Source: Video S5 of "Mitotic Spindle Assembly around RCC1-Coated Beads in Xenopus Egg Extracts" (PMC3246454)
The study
The authors couple chosen proteins to single porous glass beads, about 10 µm across, as a substitute for chromosomes. They add the beads to metaphase-arrested cytoplasmic extract of Xenopus laevis eggs and film live by wide-field fluorescence microscopy to test what each protein contributes to microtubule organisation.

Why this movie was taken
The bead carries two human proteins at a 1:1 ratio: RCC1, the exchange factor that loads the small GTPase Ran with GTP, and EB1, a protein that binds growing microtubule plus ends. It tests a microtubule-binding activity other than a kinesin motor. Extra wild-type Ran (8–10 µM) was added. Red is rhodamine-labelled tubulin (microtubules); green is the bead (Alexa Fluor 488 streptavidin). Single panel; the printed clock runs from 0 to 40 min over 81 frames, so about 0.5 min per frame if evenly spaced. Reactions were generally viewed after 30–60 min on the slide, so 0 min is probably the start of filming. No scale bar is seen in the first and last frames.

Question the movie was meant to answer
When EB1 is on the bead together with RCC1, how do the bead's position and the surrounding microtubules behave over time?

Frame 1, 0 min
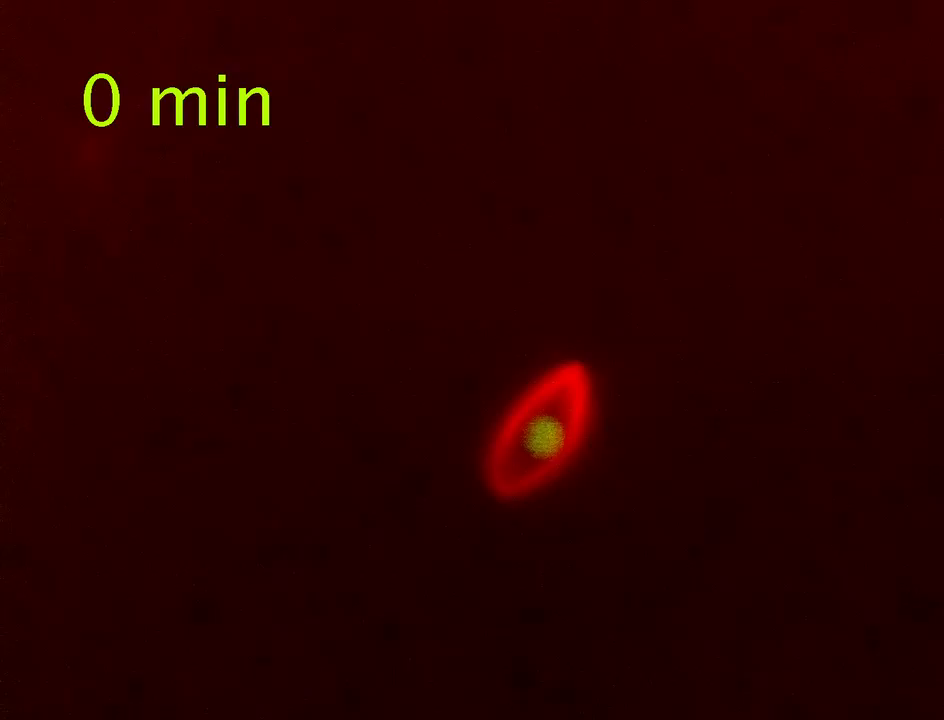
Metaphase-arrested egg extract supplies tubulin, motors and assembly factors but, here, no chromosomes; the bead stands in for chromatin. RCC1 on its surface loads Ran with GTP, and from other work RanGTP frees spindle assembly factors such as TPX2 from importins, so microtubules nucleate near the source. Dynein and NuMA then gather minus ends into poles, while kinesin-5 slides antiparallel microtubules apart. On real chromosomes, chromokinesins and kinetochores also couple chromatin to the microtubules. Here EB1 is the only added coupling: it recognises growing plus ends but is not a motor, so the test is whether such binding can hold or move the bead within the array.

Assembly is already well advanced as filming starts. Microtubules form a closed, spindle-like shell around the bead, about 36 µm long if the bead is 10 µm. The two ends are unequal: one is tapered and tubulin-rich, suggesting a well-focused pole, while the other is blunter and dimmer, so fewer microtubules probably converge there. The bead lies near the middle of the long axis. One wall runs along its flank with no resolvable gap, the other passes 2–3 µm away, and tubulin-poor hollows extend from the bead toward both poles. Most microtubules therefore seem to pass alongside the bead rather than radiate from it, so any EB1 contact is probably lateral, though wide-field imaging could miss sparse end-on contacts. Whether this central position is stable cannot be judged from one frame.

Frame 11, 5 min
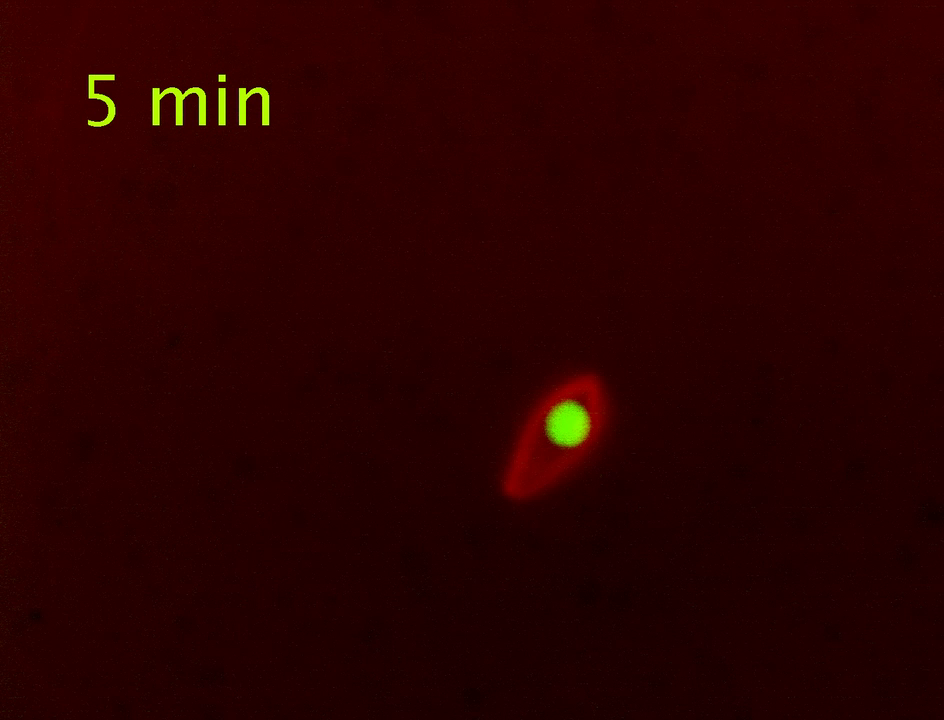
The bead is not held at the middle: it shifts about 3 µm toward the initially blunter pole by 1.5 min, then reverses and ends near the opposite, initially sharper pole. Its distance from that pole falls from roughly 22 to 13 µm by 4.5–5 min, at about 2.5 µm/min and up to 3.6 µm/min as it passes the centre, on the bead's nominal size. The whole array also tilts and swings back, but this cannot explain a shift measured between its own poles.

From other work, flux in extract spindles is similar to kinesin-5-driven sliding, about 1.8 µm/min in vitro [PMC2592692], and plus ends grow at about 23 µm/min [PMC5814149]. The average is near the first rate, but the fastest part is about twice it, so attachment to fluxing microtubules alone is a strained explanation. A minus-end-directed motor such as dynein could pull the bead, or microtubules growing or sliding in the half it leaves could push it; the movie does not separate these.

The microtubule shell reshapes with the bead, tapering at the far end and widening around the bead, so a pole's bluntness depends on where the bead is. Tubulin signal in the shell falls by nearly half, though bleaching or defocus could mimic polymer loss.

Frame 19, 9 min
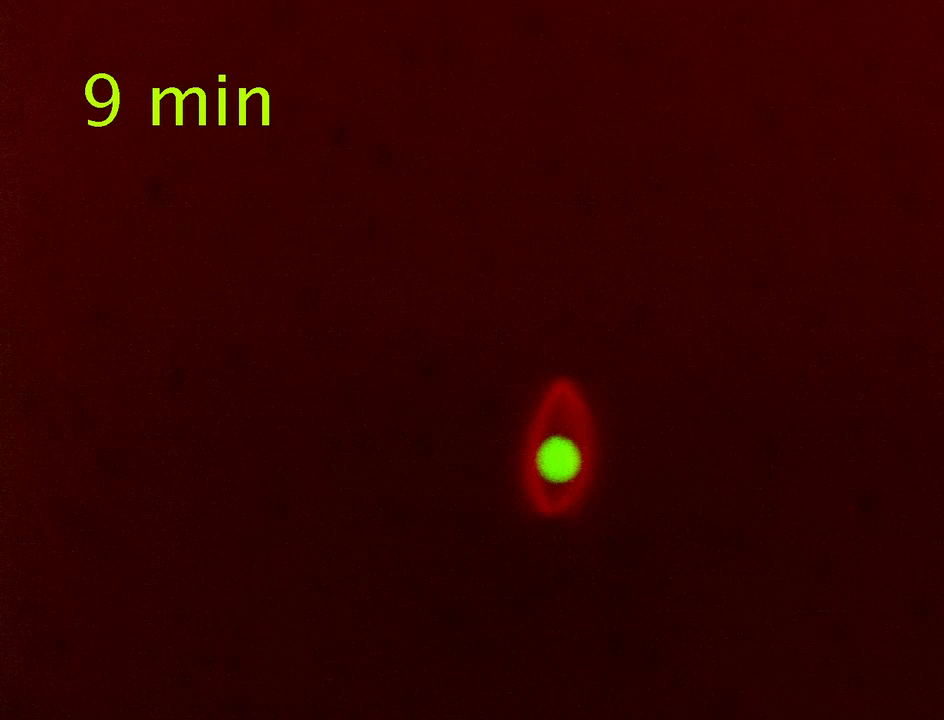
The bead reverses again: it leaves the initially sharper pole, crosses the middle of the array at about 7 min, and by 8 min lies roughly 13 µm from the opposite pole, where it stays to 9 min. It covers about 8 µm relative to the poles at 2–3 µm/min, similar to the first run. Since it does not pause at the centre, EB1 coupling does not visibly hold it there.

Leaving one pole for the other is hard to explain by steady pull on microtubules of one polarity. In extract spindles, polarities are mixed away from the poles, so the bead could switch to oppositely oriented microtubules and again be carried poleward by flux or dynein. A pushback from the narrowing shell is also possible.

The walls again widen around the bead and taper at the pole it left, so the shell is compliant. The array rotates by about 30° but stays bipolar, roughly 30 µm long.

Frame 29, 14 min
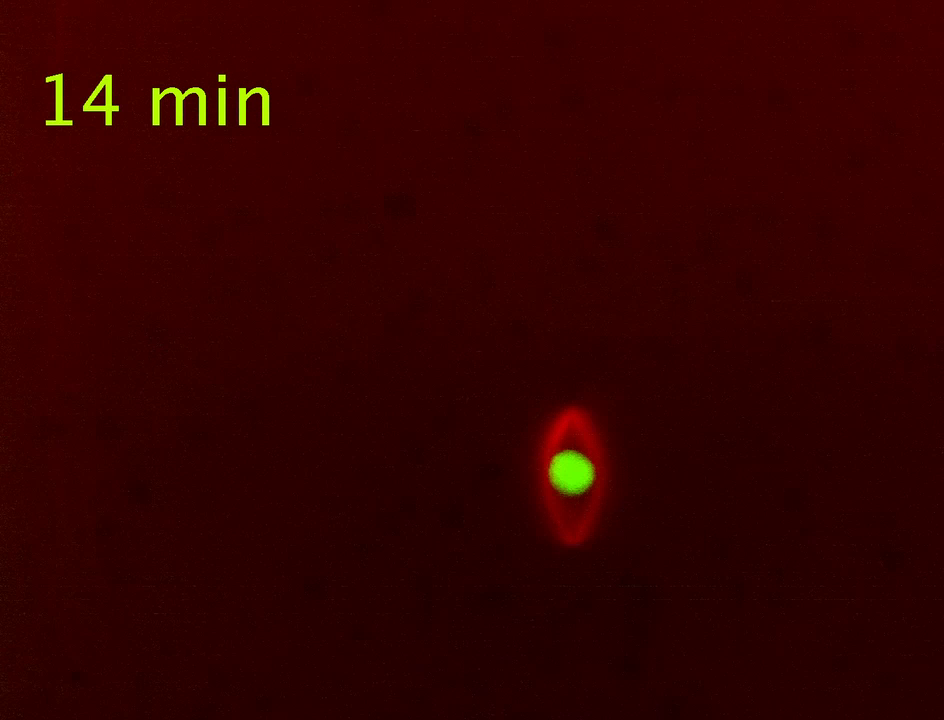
The bead completes a full pole-to-pole cycle, which makes this an oscillation rather than a one-off displacement. It leaves the initially blunter pole and crosses the middle by about 10 min. It then comes within roughly 11 µm of the initially sharper pole at 12 min, stays until 13 min, and is nearly central again at 14 min. Both legs run at roughly 2–3 µm/min, and visits to the same pole recur about every 7–8 min.

Repeated turns at similar distances from each pole argue against simple drift. More likely, minus-end-directed transport or flux alternately wins from each half, with crowding or the narrowing shell favouring reversal near a pole. The central position at 14 min is probably another pass. EB1 therefore does not stop the oscillation, though without RCC1-only beads here its contribution is unknown.

The array stays about 30 µm long and bipolar while swinging about 30°, with its far end tapering and the shape evening out as the bead recentres. Tubulin signal recovers at the initially sharper pole, so bleaching alone cannot explain the earlier dimming.

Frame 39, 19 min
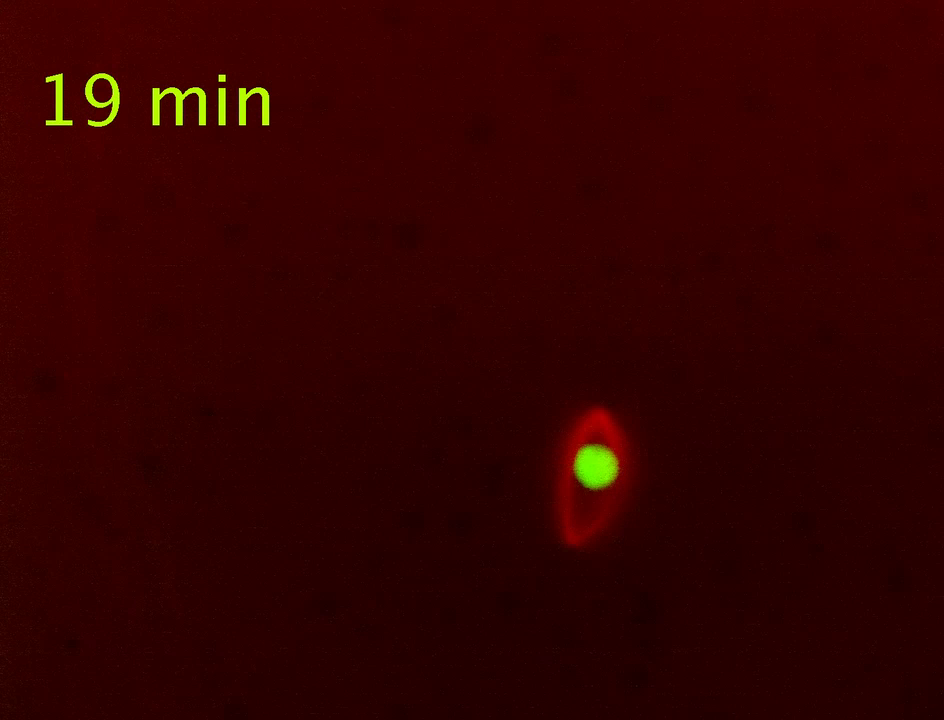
The bead keeps oscillating, so the central position at 14 min was indeed a passing one. It moves on toward the initially blunter pole, slows and turns at about 16 min, still about 14.5 µm away. It recrosses the middle between 16.5 and 17 min, comes within about 13 µm of the initially sharper pole at 18–18.5 min, and by 19 min has already turned back by about 1 µm. The return run averages 2–2.5 µm/min, with a peak near 3.5 µm/min at the middle, as before.

The turn on the blunter side comes barely 2 µm past the middle, and visits to the sharper pole are now about 6 min apart. The cycle is therefore less regular than the earlier 7–8 min suggested, and crowding at a pole need not trigger reversal. A changing balance between the two halves, through attachment, pulling or pushing, fits better, though microtubule polarity is not visible.

During the return, the bead sits about 1 µm off the long axis, and the wall bulges around it; those bundles could be its track, or merely be pushed aside. The vacated half stays hollow and tapers, while the array tilts by 25–30°, partly swings back and remains bipolar at about 33 µm.

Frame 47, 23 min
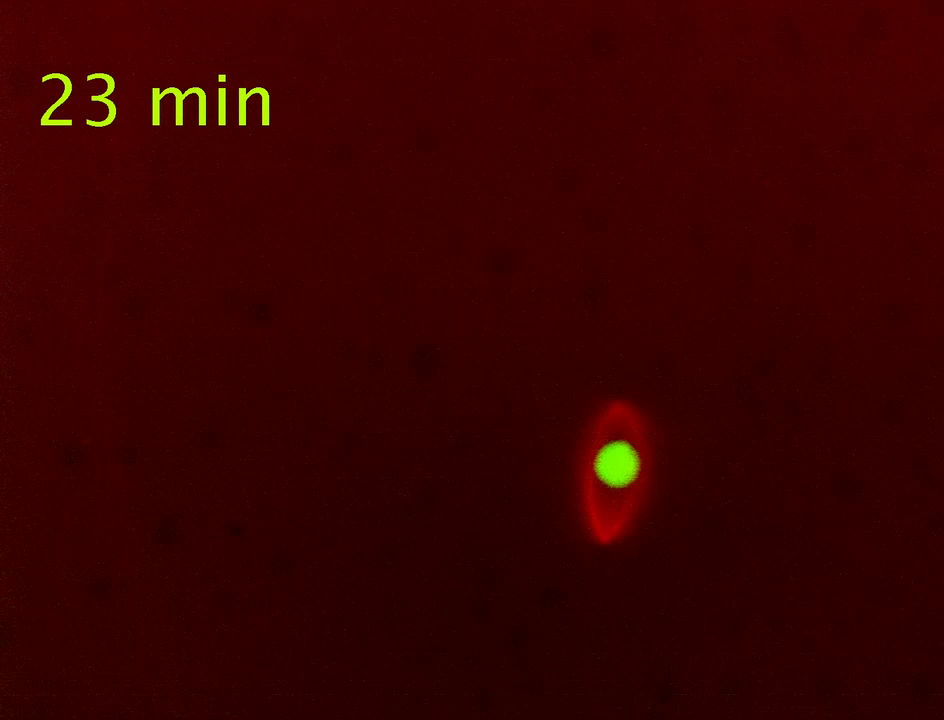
The bead goes through its largest and fastest swing so far, completing the reversal that began just before 19 min. It crosses the middle at about 19.5 min and by 21 min lies nearly 6 µm past it, within about 12 µm of the initially blunter pole. It turns there, is central again at about 22.5 min, and by 23 min is about 2 µm past the middle, still heading back.

Both crossings peak at roughly 5 µm/min, faster than the 3–3.6 µm/min peaks of earlier legs. In extract spindles flux is similar to kinesin-5 sliding, about 1.8 µm/min in vitro [PMC2592692], so passive carriage on fluxing microtubules is probably not enough. Dynein-driven transport, pushing by microtubules in the half being left, or recoil of the stretched shell after attachments release could supply the speed.

The shell follows the bead: the vacated half tapers at once, and the array is nearly symmetric as the bead recentres. Tubulin follows more slowly. The initially blunter pole becomes the more tubulin-rich one at 22–23 min, after the bead has turned away from it, as expected if RanGTP near the bead adds microtubules that are then carried poleward. The array lengthens by only 1–2 µm during the excursion and stays bipolar, while EB1 still provides no visible central hold.

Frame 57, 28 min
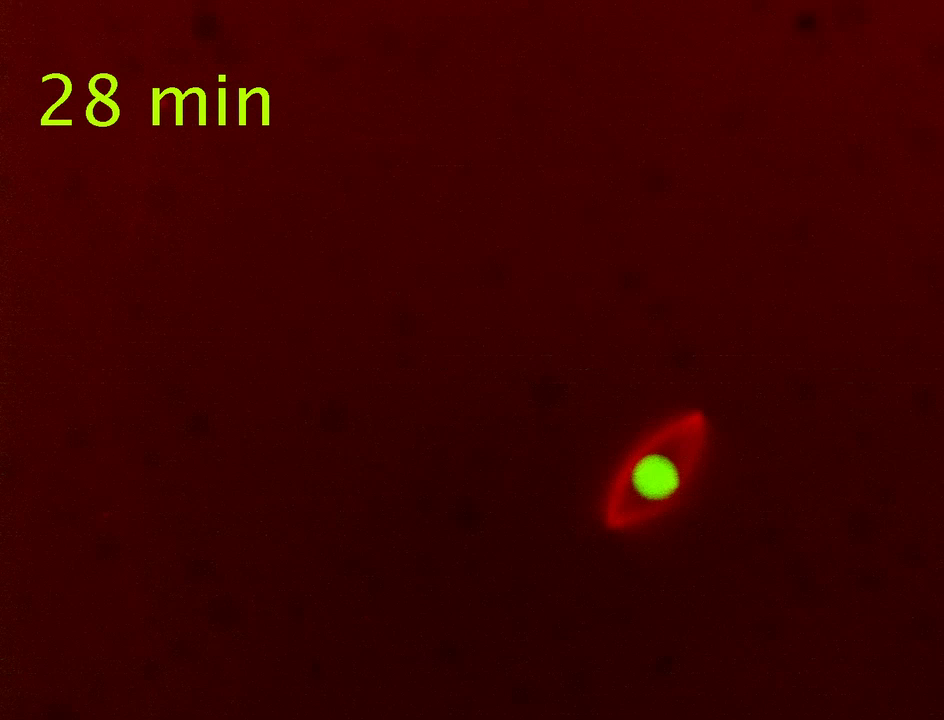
The bead's oscillation shrinks sharply, and for the first time it lingers near the middle. It continues toward the initially sharper pole but turns at about 24 min, only some 3 µm past the centre. It recrosses between 25 and 25.5 min, briefly at about 4 µm/min, then stays within about 1.5 µm of the centre, on the other half's side, until 28 min. Earlier crossings took the bead straight through, so forces from the two halves are probably closer to balance. Under three minutes cannot separate damping from a pause, nor show that EB1 is responsible.

As the bead turns back, the array swings about 40°, mostly between 24 and 25.5 min, then holds its new tilt. Particles in the surrounding extract shift together without turning around it, so a broad swirl of extract does not explain the rotation. With the bead near the centre, both ends taper, and the initially sharper pole regains focus and tubulin signal soon after the bead's visit to its half. The bead sits about 1 µm off-axis, closer to one wall, so lateral contact or friction could help slow it. The array remains bipolar at about 33–35 µm.

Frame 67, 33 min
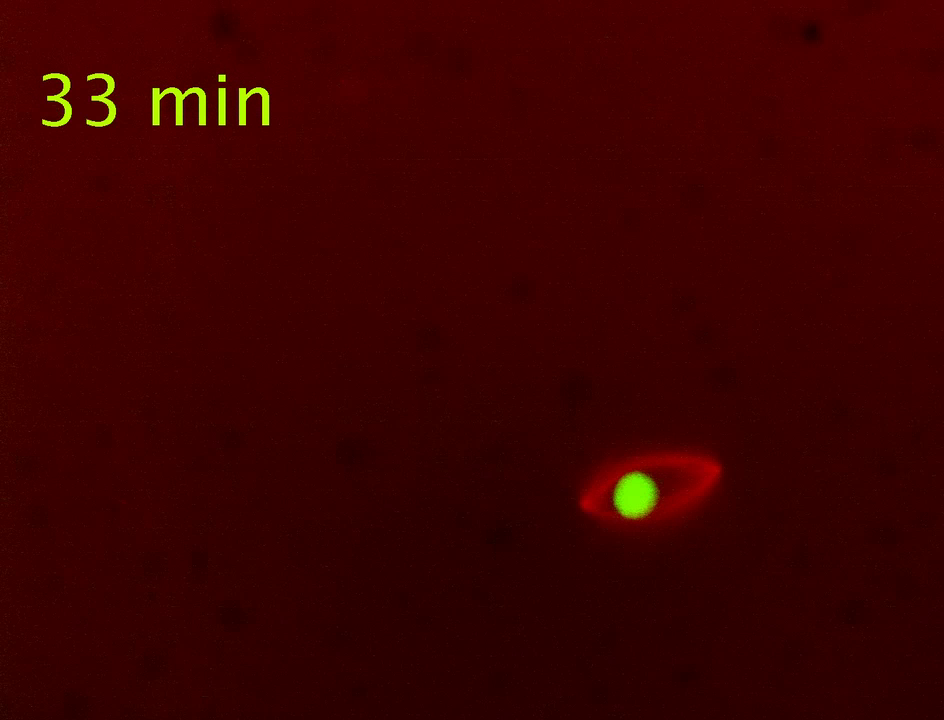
The lull near the middle was a pause in the oscillation, not a lasting hold: the bead resumes pole-to-pole travel. It drifts across the centre at about 29.5 min and turns at 31 min, only some 3 µm toward the initially sharper pole. It recrosses just before 32 min and is roughly 4 µm past the middle at 33 min, about 13 µm from the initially blunter pole. The outward drift is slow, about 2 µm/min, but the return averages 3.5 µm/min and peaks near 5 µm/min. Small excursions followed by a fast run suggest forces that were briefly near balance until one side won, perhaps through a change in motor engagement, microtubule growth or attachment. EB1 may add grip, but it does not keep the bead from leaving the centre.

The array rotates by about 40°, nearly all between 30 and 31 min and some 30° of it within half a minute, while the bead moves outward from just past the centre. Particles in the surrounding extract do not turn with it, so a wide swirl is not the cause; flow close to the array or forces between bead and shell remain possible. The shell stays bipolar at about 35 µm, hollowing in the vacated half while both ends remain pointed.

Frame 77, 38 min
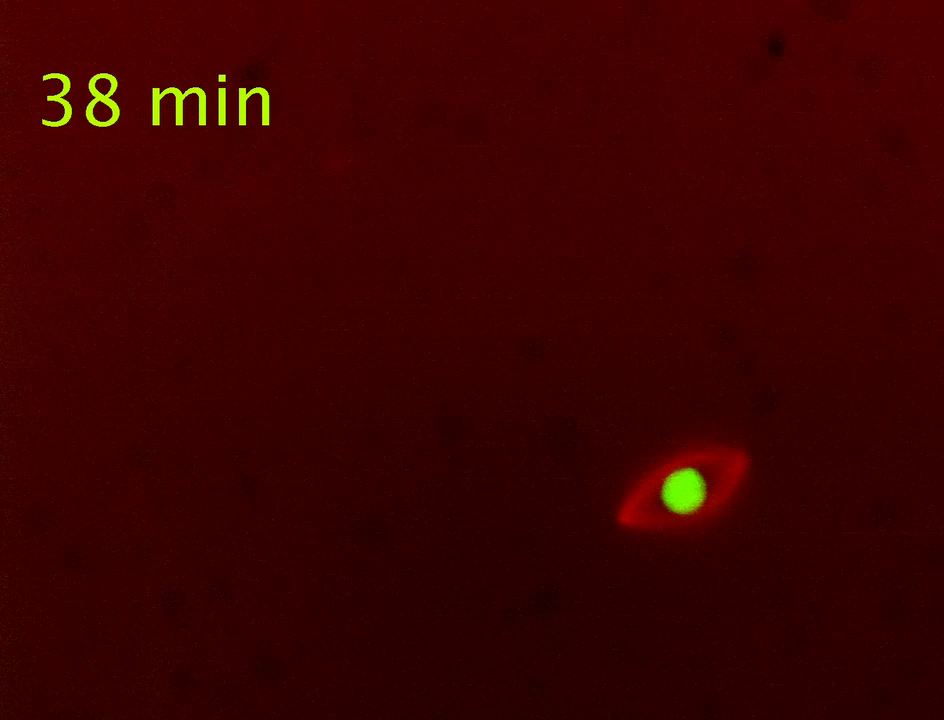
The bead turns back soon after 33 min, roughly 13 µm from the initially blunter pole, and settles at the middle of the array instead of shooting through. It recovers about 1.5 µm by 34 min, then slows and waits 1–1.5 µm short of the midpoint from 35 to 36 min. It then steps to the centre within about half a minute and stays within about 0.5 µm of it to 38 min. Its earlier lull was off-axis; now it also lies close to the long axis.

The slow approach, never above 2 µm/min before the wait, suggests that forces from the two halves come into balance as the bead nears the midpoint, with drag or many weak attachments damping overshoot. EB1 binding could add such friction, but this is a guess, and the previous pause ended in renewed travel.

As the bead settles, the shell tapers at both poles with its length steady. Tubulin is still uneven: the initially blunter pole, which the bead visited at 33 min, stays the brighter one. The array tilts back and forth by 10–20° while the bead stays central, so tilting does not require the bead to move between poles.

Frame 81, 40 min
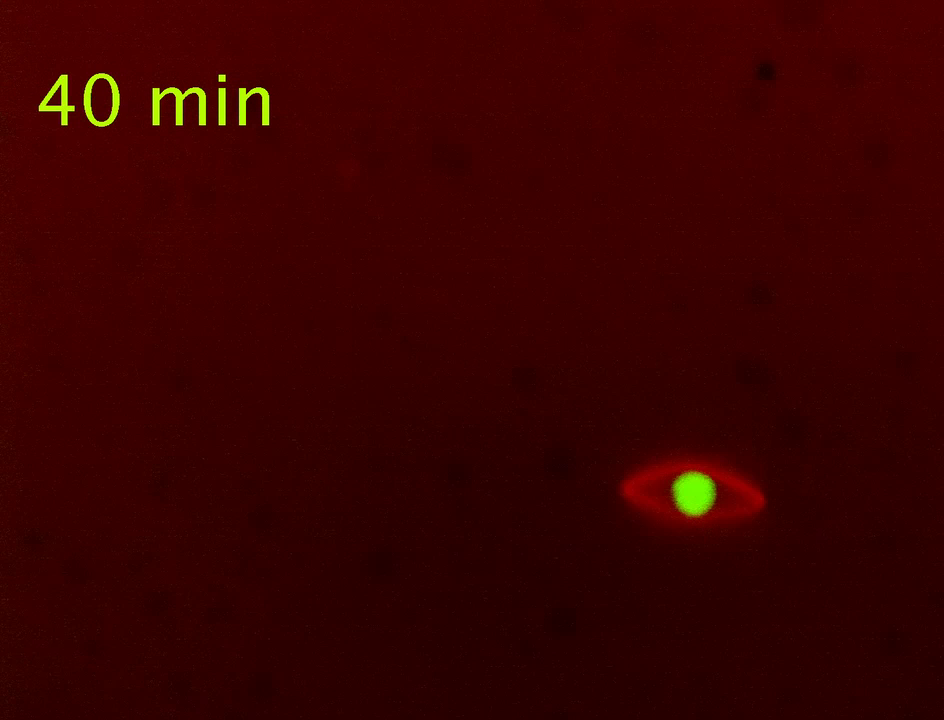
The bead stays near the midpoint, so whatever forces the two halves exert on it remain close to balance until filming ends. It strays only about 1 µm along the axis around 39 min and is central again at 40 min. This is the tightest centring so far, lasting about three and a half minutes. The earlier, looser lull lasted longer and still ended in renewed travel, so stable centring is not shown.

The array swings about 30°, nearly all in the last minute, while the bead shifts only 1–1.5 µm between the poles. This strengthens the view that rotation and oscillation are separable. Nearby particles slide past the array by 3–4 µm per half minute but do not turn around it, so extract moves relative to the array without a broad swirl that would rotate it; uneven drag close by remains possible.

The microtubule shell stays bipolar, about 34 µm long and tapered at both ends, with its walls close along the bead's flanks and hollows toward both poles. With RCC1 and EB1, then, the bead makes repeated, irregular excursions interrupted by central pauses. Dynein or growing and sliding microtubules could supply the force. RCC1-only beads in companion movies also oscillate, so EB1 is not needed for the motion and has not abolished it.

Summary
RCC1 on the bead loads Ran with GTP, which (from other work) frees assembly factors that nucleate microtubules; extract motors then focus minus ends into poles. Here a bipolar shell already encloses the bead at 0 min. It stays bipolar for 40 min, about 32–36 µm long on the bead's nominal size. Its tubulin signal falls by about half in the first 8 min and then holds level.

The bead is far more mobile than the shell's length. It nears the initially sharper pole at 5, 12.5 and 18.5 min and the opposite pole at 8.5, 16 (weakly) and 21 min, averaging about 2–4 µm/min with peaks near 5. Excursions shrink at 24–31 min, with a loose lull near the middle, before another run toward the initially blunter pole by 33 min. From 36.5 min the bead stays within about 1 µm of the midpoint. Forces from the two halves that alternately win fit this best; whether dynein pulls the bead or microtubules push it is not shown. The array also rotates and drifts, largely independently of the bead and without a matching swirl of the surrounding extract.

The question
With RCC1 and EB1 on it, the bead oscillates irregularly between the poles, interrupted by central pauses, while its microtubules remain one bipolar array that deforms around it. The movie answers this descriptive question clearly for one bead: compare 5 min (near one pole), 21 min (near the other), 33 min (displaced again) and 40 min (central). The study's companion movies supply the comparison. Two RCC1-only beads also oscillate, one by 7–9 µm either side of centre at its widest, the other by about 4 µm in its first half hour. A bead with RCC1 and a non-motile kinesin stays within about 1–1.5 µm of its usual position for 49 min. The EB1 bead, reaching 4–6 µm, behaves like the RCC1-only beads. EB1 binding, as coupled here, therefore does not replace the kinesin's hold. Whether EB1 alters speed, amplitude or pausing cannot be judged from one bead, and whether the final centring would last is unanswered.

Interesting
1. Pole shape and pole tubulin follow the bead on different clocks. The vacated half tapers at once, whereas the pole just visited becomes the brighter one about 2 min later (14, 23 min). RanGTP near the bead may add microtubules that are then carried poleward. The lag is clear in this movie, but the cause is a guess. Test: image tubulin speckles while moving a bead magnetically, with and without kinesin-5 inhibition.

2. The shell walls run within about 1 µm of the bead's flanks for most of the movie, with hollows only toward the poles, yet EB1 does not anchor it. EB1 favours growing ends and probably lets go quickly, while the non-motile kinesin can grip the sides of microtubules; immobilised EB1 may also bind poorly. Confidence is moderate, since wide-field blur hides single contacts. Test: measure microtubule binding to each bead type, and add a side-binding protein that is not a motor.

3. Peak runs near 5 µm/min exceed the roughly 1.8 µm/min of kinesin-5 sliding, to which extract flux is similar [PMC2592692], but lie far below plus-end growth of about 23 µm/min [PMC5814149]. Dynein is needed for DNA beads to move poleward at anaphase in mouse eggs [PMC2664963]. Yet a monopolar RCC1 bead in a companion movie moves away from its pole with microtubules trailing behind, as if pushed. Either force, or both, could act here. Test: track many beads at finer time steps, inhibiting dynein, kinesin-5 or microtubule growth after assembly.

